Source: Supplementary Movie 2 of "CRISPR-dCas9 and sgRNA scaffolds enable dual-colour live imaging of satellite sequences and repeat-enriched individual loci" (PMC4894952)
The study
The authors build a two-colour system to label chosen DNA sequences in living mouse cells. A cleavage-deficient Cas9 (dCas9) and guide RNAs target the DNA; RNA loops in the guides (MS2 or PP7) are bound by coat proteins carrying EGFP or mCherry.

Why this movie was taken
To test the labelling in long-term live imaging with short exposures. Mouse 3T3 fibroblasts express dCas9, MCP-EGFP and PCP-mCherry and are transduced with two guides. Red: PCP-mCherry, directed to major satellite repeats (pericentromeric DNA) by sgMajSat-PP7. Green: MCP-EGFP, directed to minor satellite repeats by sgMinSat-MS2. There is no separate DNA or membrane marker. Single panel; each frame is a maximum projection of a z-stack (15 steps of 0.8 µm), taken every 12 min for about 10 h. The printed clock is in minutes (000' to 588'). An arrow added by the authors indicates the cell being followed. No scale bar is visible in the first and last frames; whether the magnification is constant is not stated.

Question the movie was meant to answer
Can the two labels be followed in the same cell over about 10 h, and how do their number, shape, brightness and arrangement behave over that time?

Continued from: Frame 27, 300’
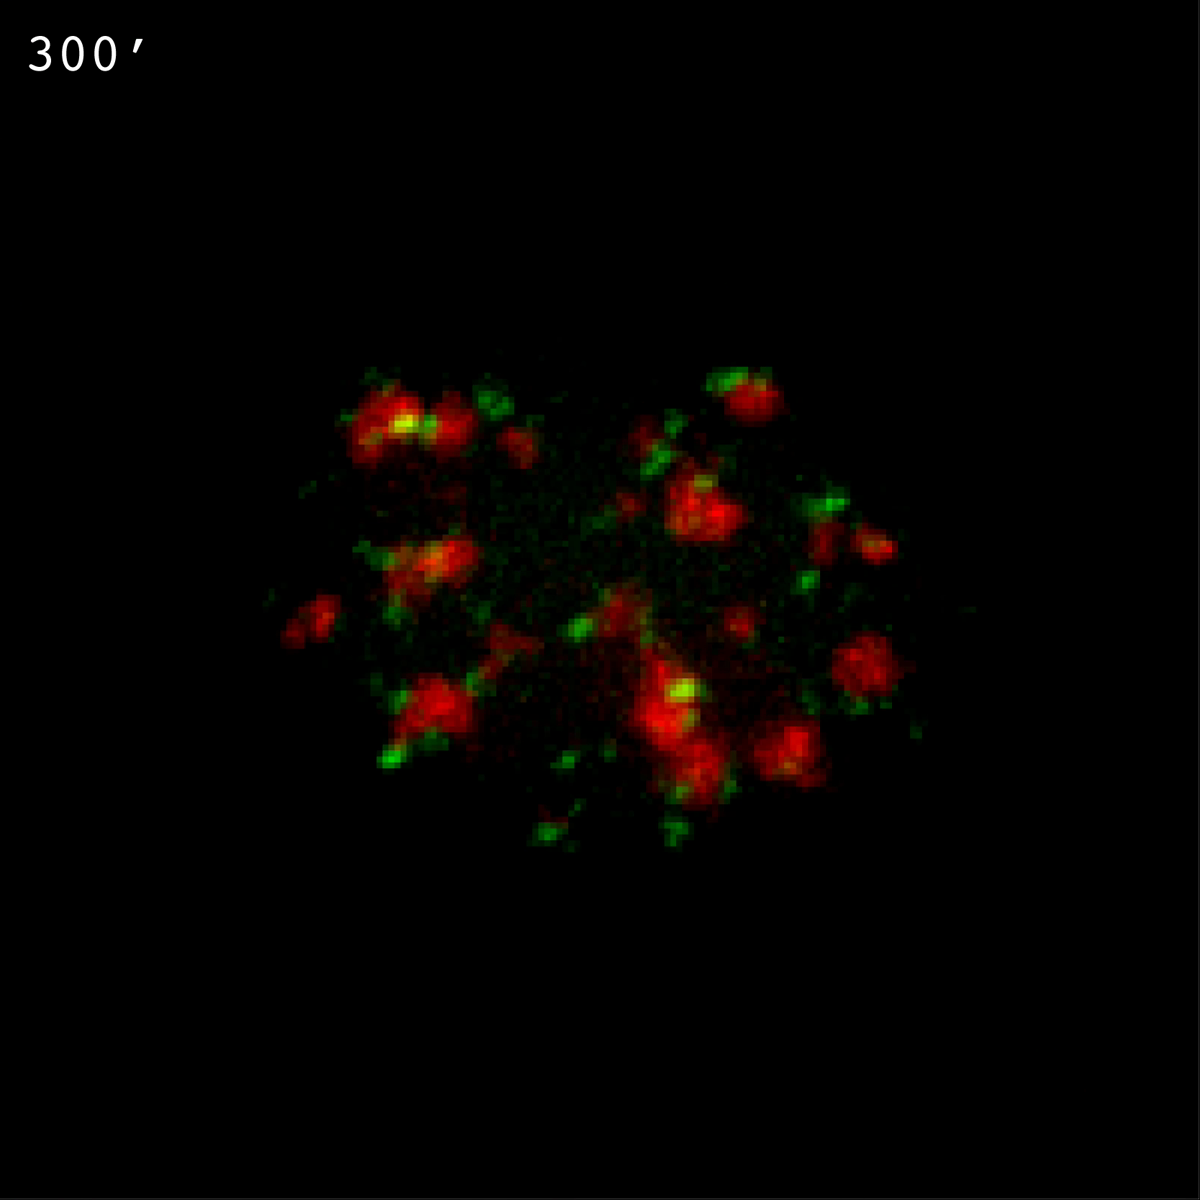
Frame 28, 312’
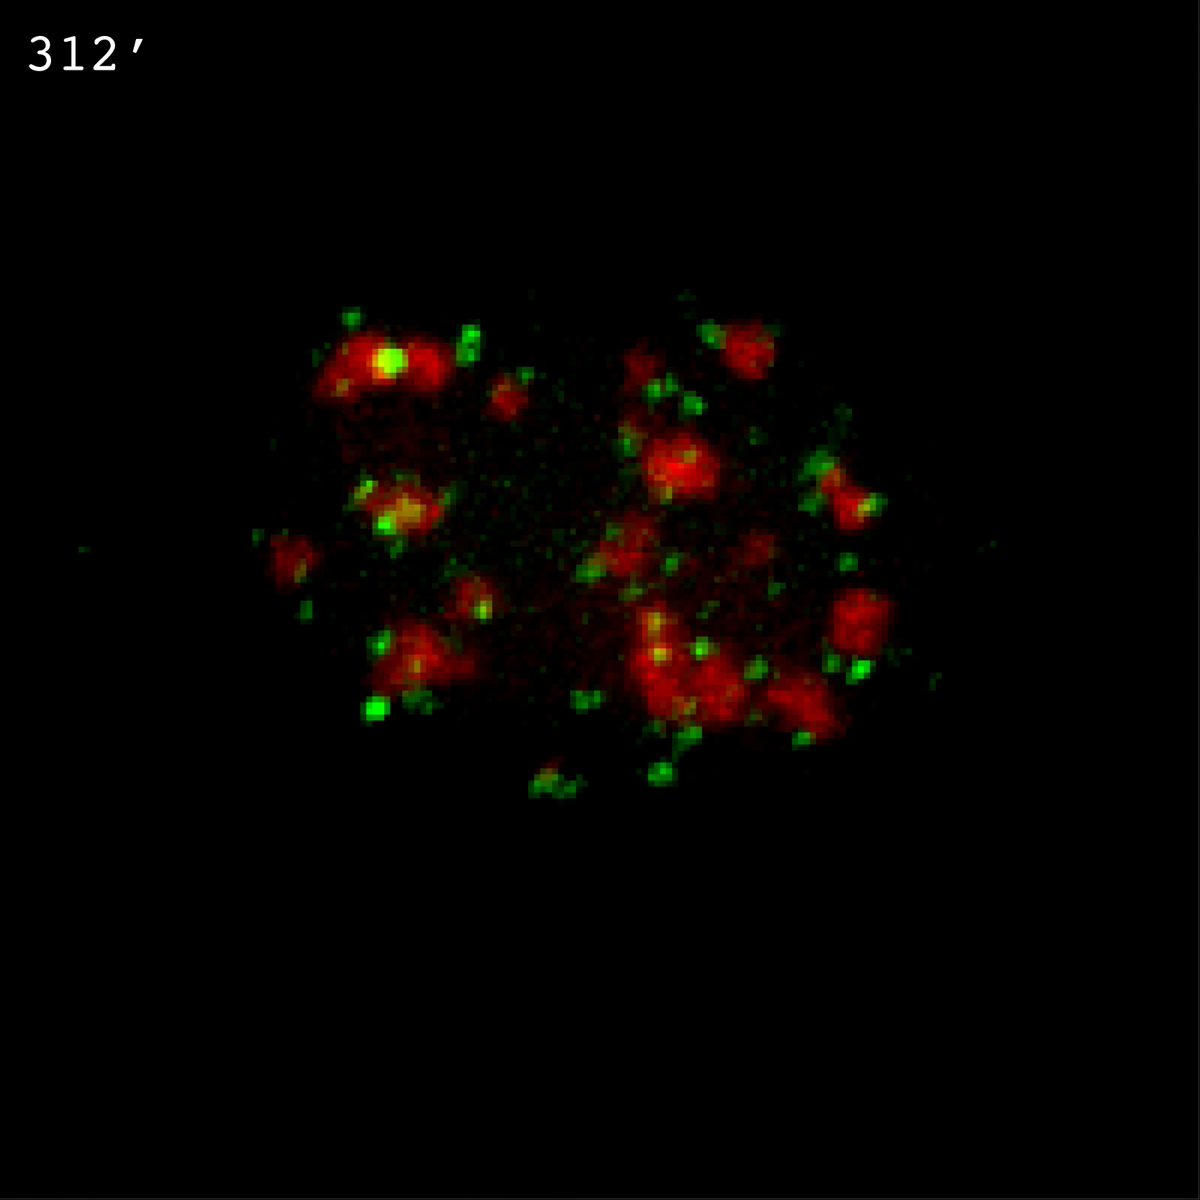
The marked daughter's nucleus has stopped turning. The whole centromere set shifts upward together, by cell movement or stage drift, and what remains shows no consistent rotation, so the swing that slowed by 300' has ended and net pulling on the envelope is probably near balance.

With rotation absent, local rearrangement stands out. The lower PCP-mCherry lobe of the chain swings up beside its partner, turning a line into a side-by-side pair closer to the lower-right body, while the body above the chain moves toward the upper inner chromocentre. Loosely tethered pericentromeres diffusing within confined space could do this; a small tilt could add to it. The faint bridge I noted at 300' is now a gap with separate MCP-EGFP foci, which weakens the stretched-array reading.

The upper inner chromocentre looks rounder again, a shape that has not held before. Many MCP-EGFP foci are crisper and brighter, including beside the right-hand body, arguing against label loss, though focus may contribute.

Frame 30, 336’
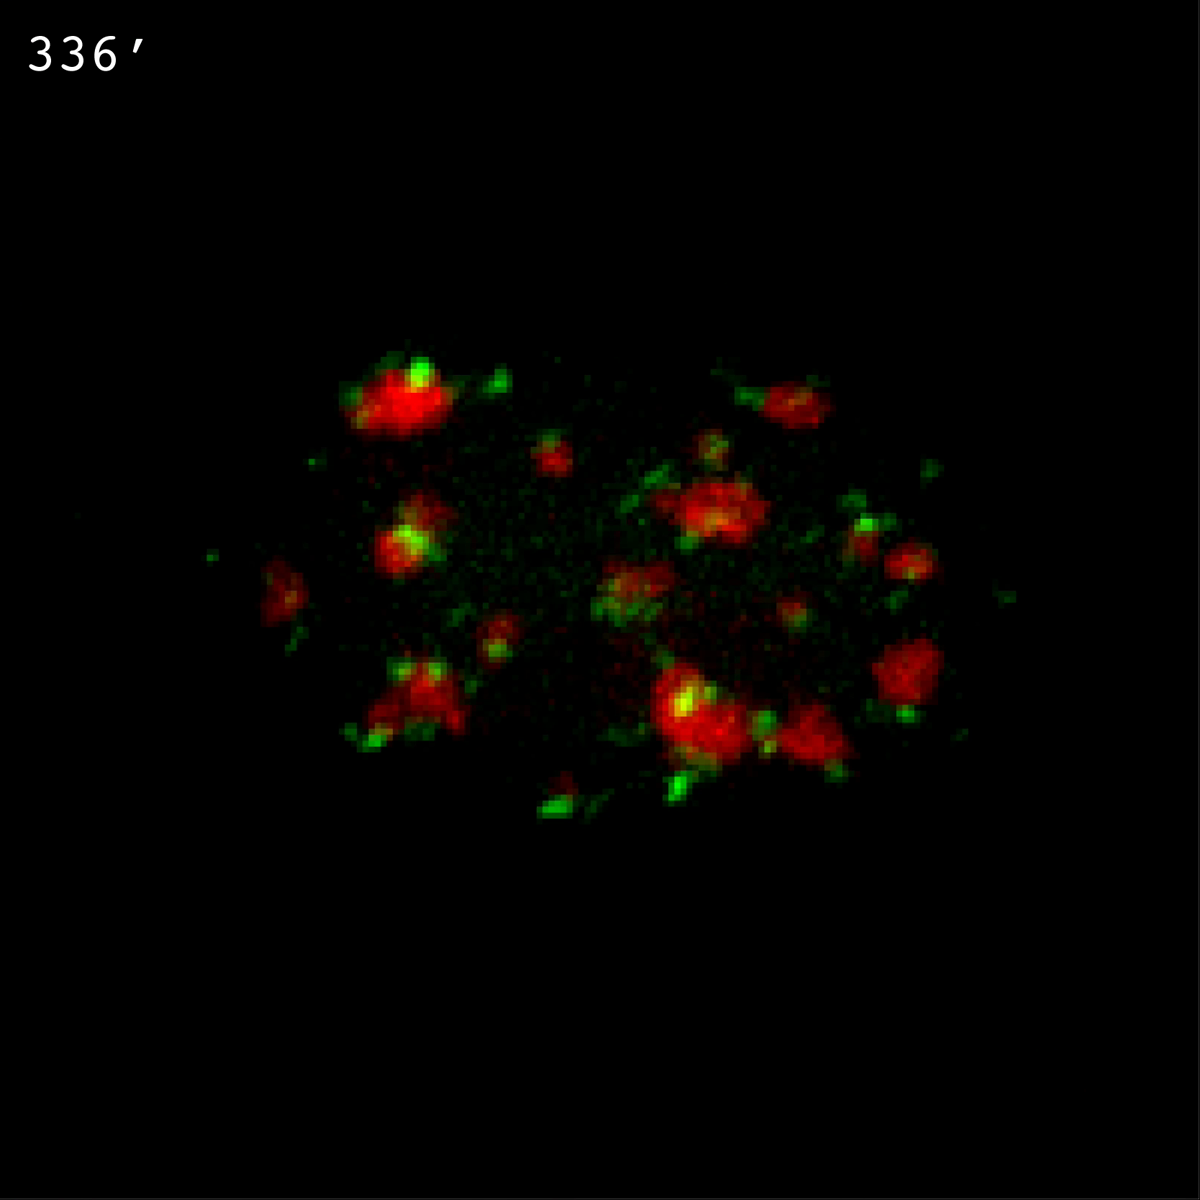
The marked daughter's nucleus is probably changing shape rather than turning. Over both steps, its far-left and right-hand PCP-mCherry bodies move about 10% apart while its upper and lower bodies draw closer by a similar amount, with only a few degrees of clockwise turn and a shared downward drift. Tilt alone would foreshorten one axis without lengthening the other, so deformation by actin as the cell elongates or spreads is plausible, though the cytoskeleton is unmarked.

Contacts change in both directions. The elongated upper-right body, with MCP-EGFP foci at both ends, parts into two separate bodies, more than the overall stretch predicts, so it was probably two loosely touching pericentromeres. The top cluster instead shortens against that stretch and loses its lobing, by joining or by overlap in depth. The lower pair I described as side by side at 312' lined up again by 324', then compacted, so that arrangement was not settled. An MCP-EGFP focus persists between this pair and its lower-right neighbour.

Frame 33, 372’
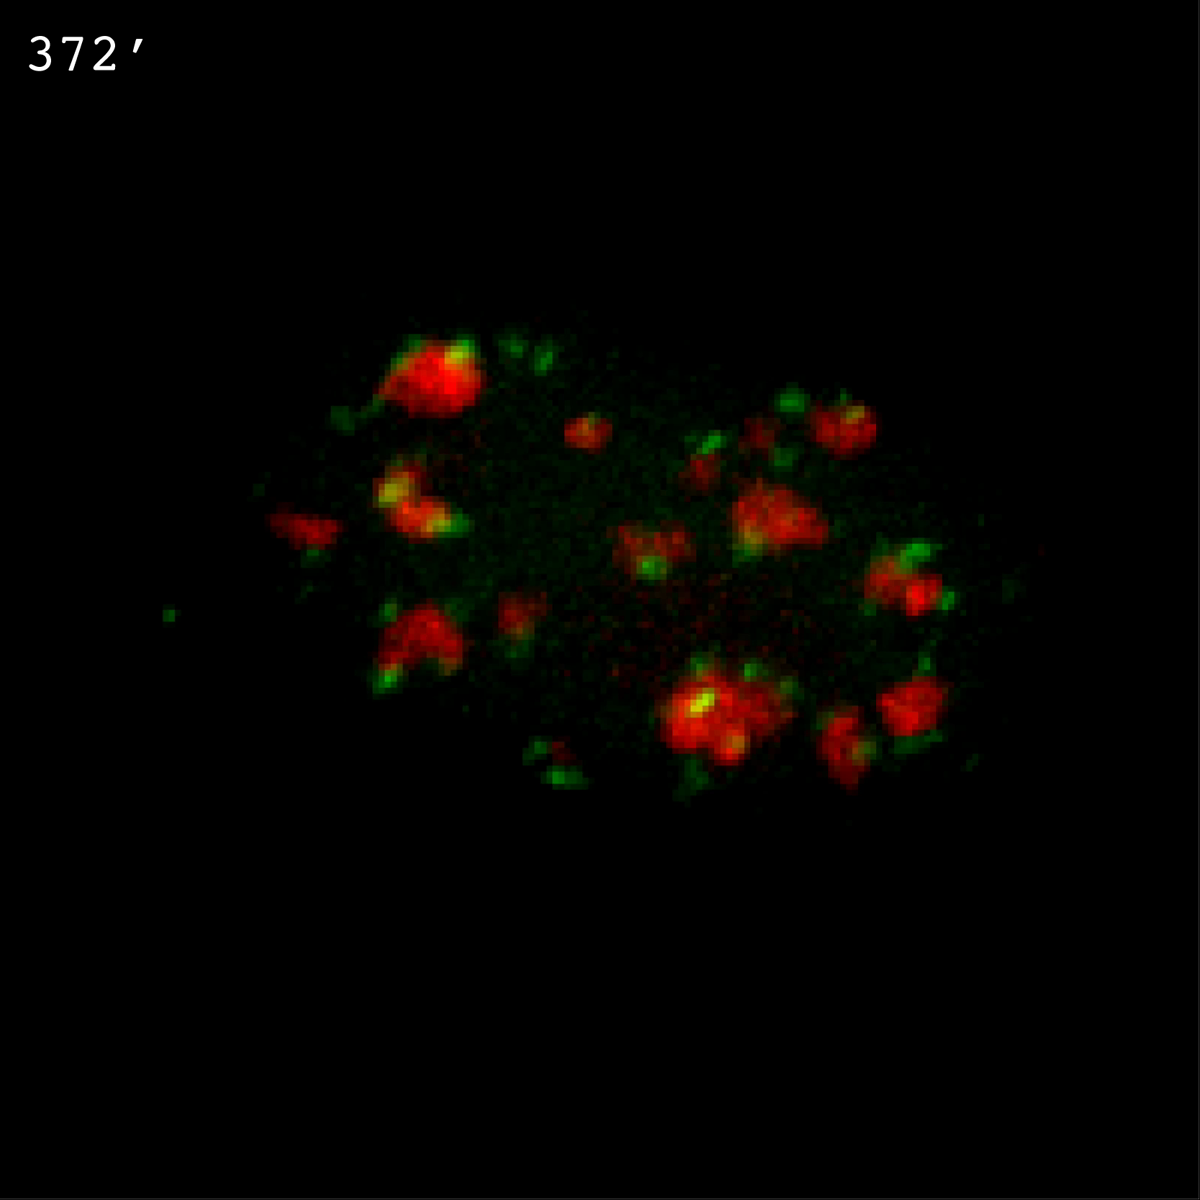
The marked daughter's nucleus resumes a slow clockwise turn, about 7–9° spread over three steps, as its left-hand centromeres rise, the right-hand ones sink and the upper ones shift right. The elongation seen by 336' holds across the nucleus and the short axis narrows slightly more, so a sustained change in cell shape or actin tension is more plausible than a passing squeeze.

Pericentromeres also exchange neighbours. A side lobe of the upper inner chromocentre separates by 348' and stays apart as a small PCP-mCherry body, so it was touching rather than fused. Two small right-hand bodies come into contact and remain so, and the lower-right and right-hand bodies draw about 30% closer. A small body near the right centre is lost from view by 348'; it may have joined or overlapped another.

The MCP-EGFP focus I said persisted beside the lower pair is no longer distinct in that gap. Some foci look dimmer at 372' as nuclear haze rises, which focus or coat-protein release could cause.

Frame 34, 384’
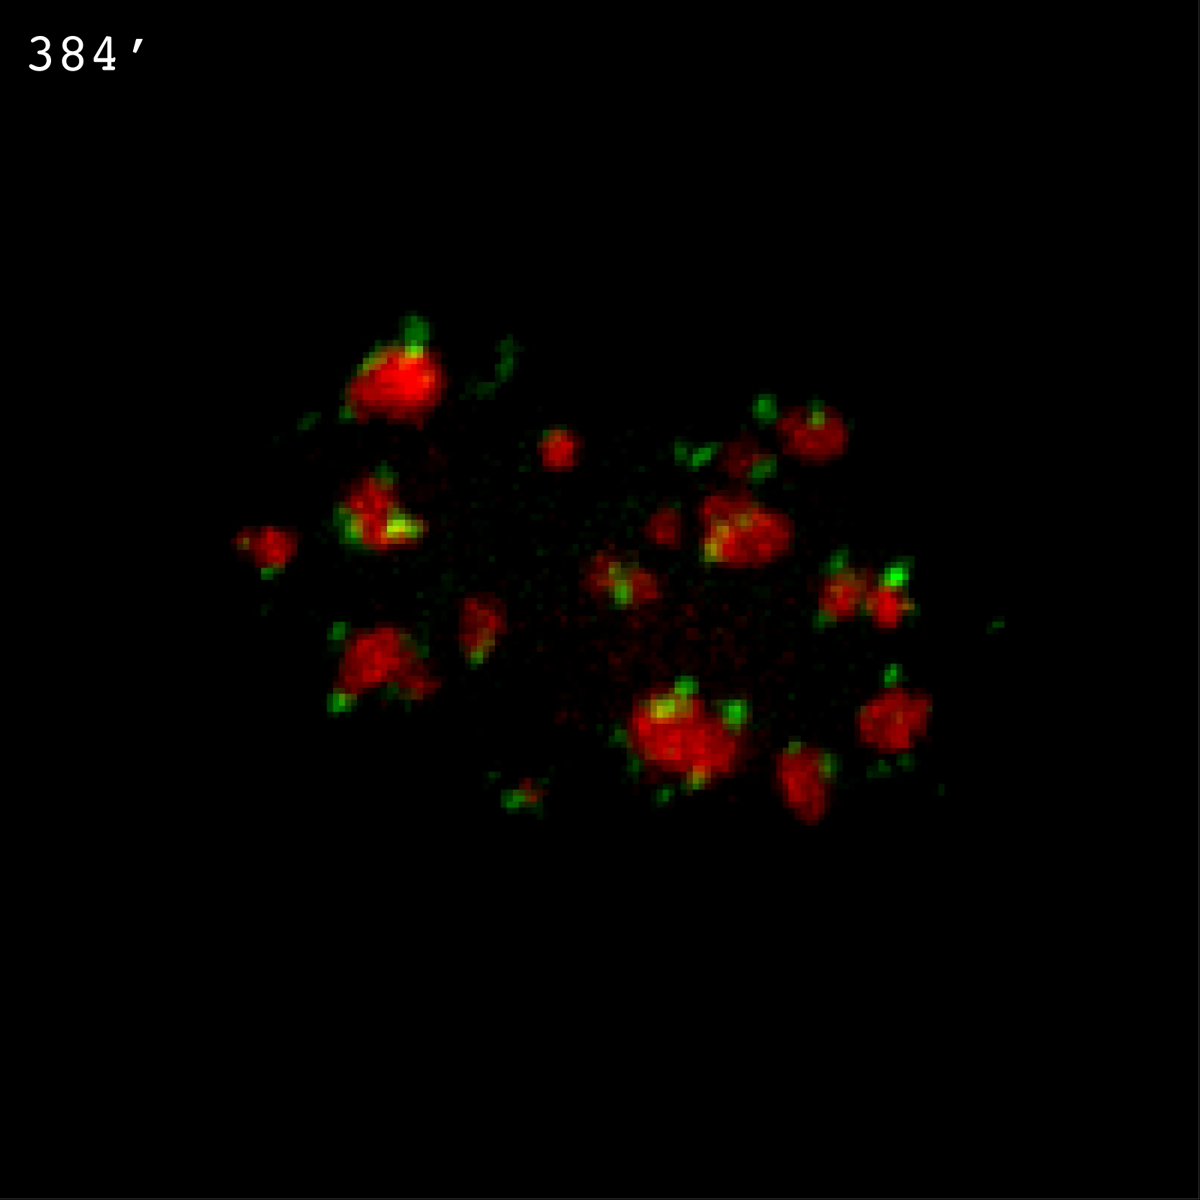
The marked daughter's nucleus pauses its slow clockwise turn. Nearly all centromeres shift left and slightly down together, by cell migration or stage drift, with no consistent rotation left over. Its length holds, but upper and lower bodies move about 5% apart, so the squeeze across the short axis may be easing, although a small tilt could look similar.

Several recent contacts prove loose. The right-hand and lower-right PCP-mCherry bodies separate by about 40%, undoing their approach, and the small right-hand pair I described as remaining in contact is opening. Conversely, the large lower chromocentre draws in its dim side lobe, by compaction or overlap in depth. The small body above the upper inner chromocentre may have moved down beside it, but it no longer has its bright MCP-EGFP neighbour, so the match is uncertain.

Nuclear haze falls and many MCP-EGFP foci sharpen, so the dimming at 372' was more likely focus than lasting coat-protein release.

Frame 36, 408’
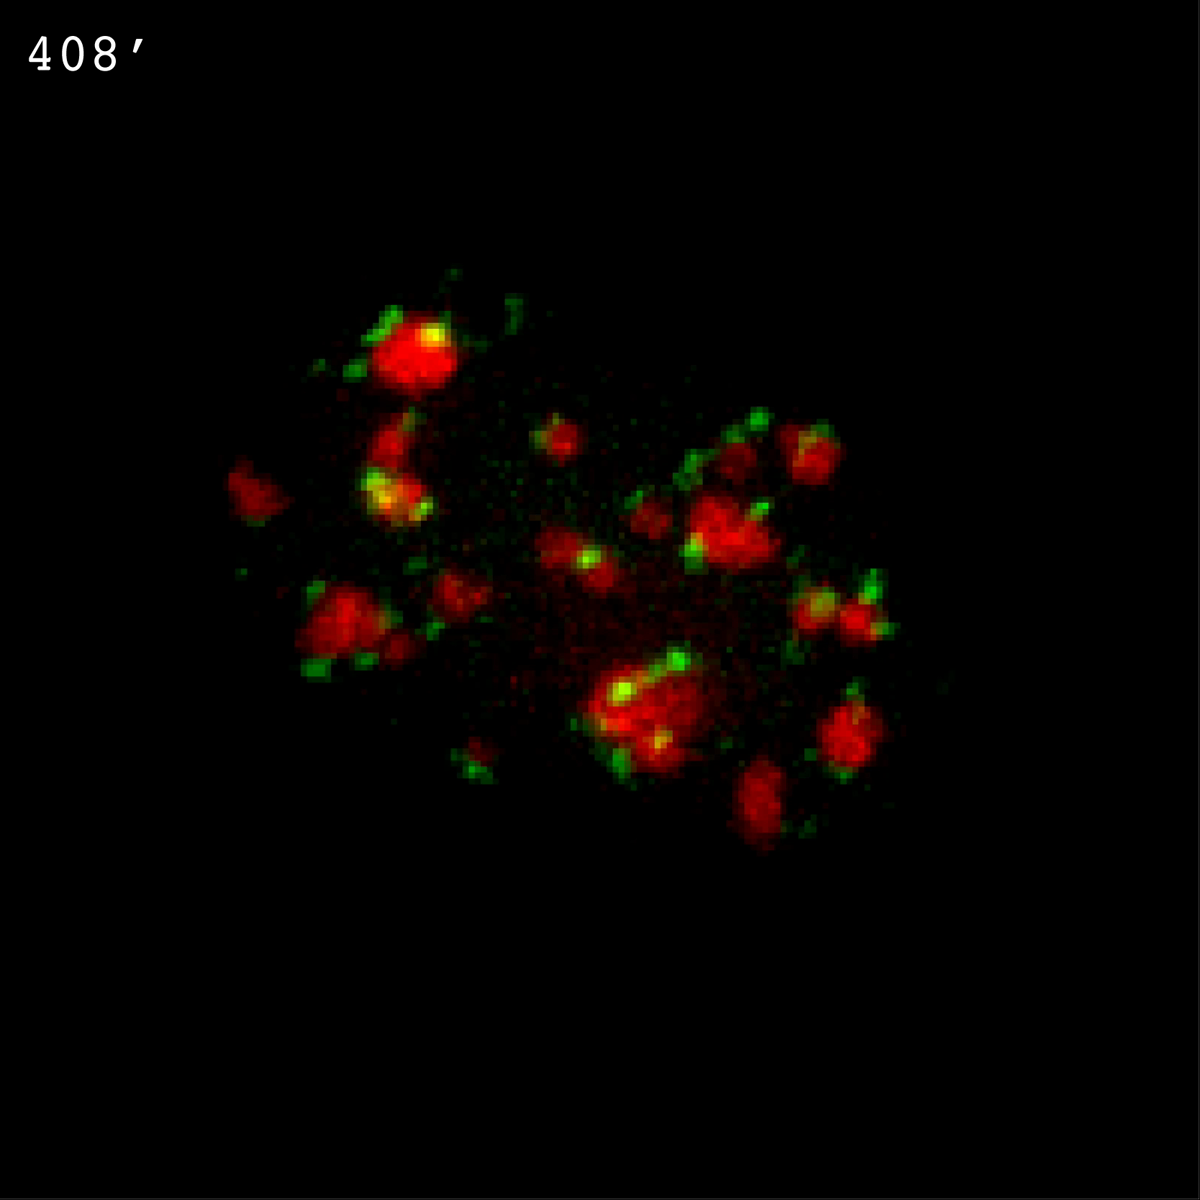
The marked daughter's nucleus resumes its clockwise turn, roughly 6–8°, nearly all in the second 12 min. Its left-hand centromeres rise, the right-hand ones sink and the upper and lower ones shift oppositely, on top of a shared drift. Overall length hardly changes, and upper and lower bodies show no further separation, so the easing I suggested at 384' is not supported. Cytoskeletal pulling probably comes in bursts on a nucleus of stable shape.

Some pericentromeres loosen. The left body beneath the top cluster parts into two PCP-mCherry lobes by 396', which still look stretched apart at 408'. The central body draws out into two lobes with an MCP-EGFP focus between them and slides left beyond the shared motion; touching pericentromeres or a deformed chromocentre would both fit. The small right-hand pair keeps its spacing, so I overread its opening. The large lower chromocentre again shows a dim side, arguing against settled compaction, while MCP-EGFP now forms a bar along its upper edge, perhaps neighbouring minor satellites aligned in projection.

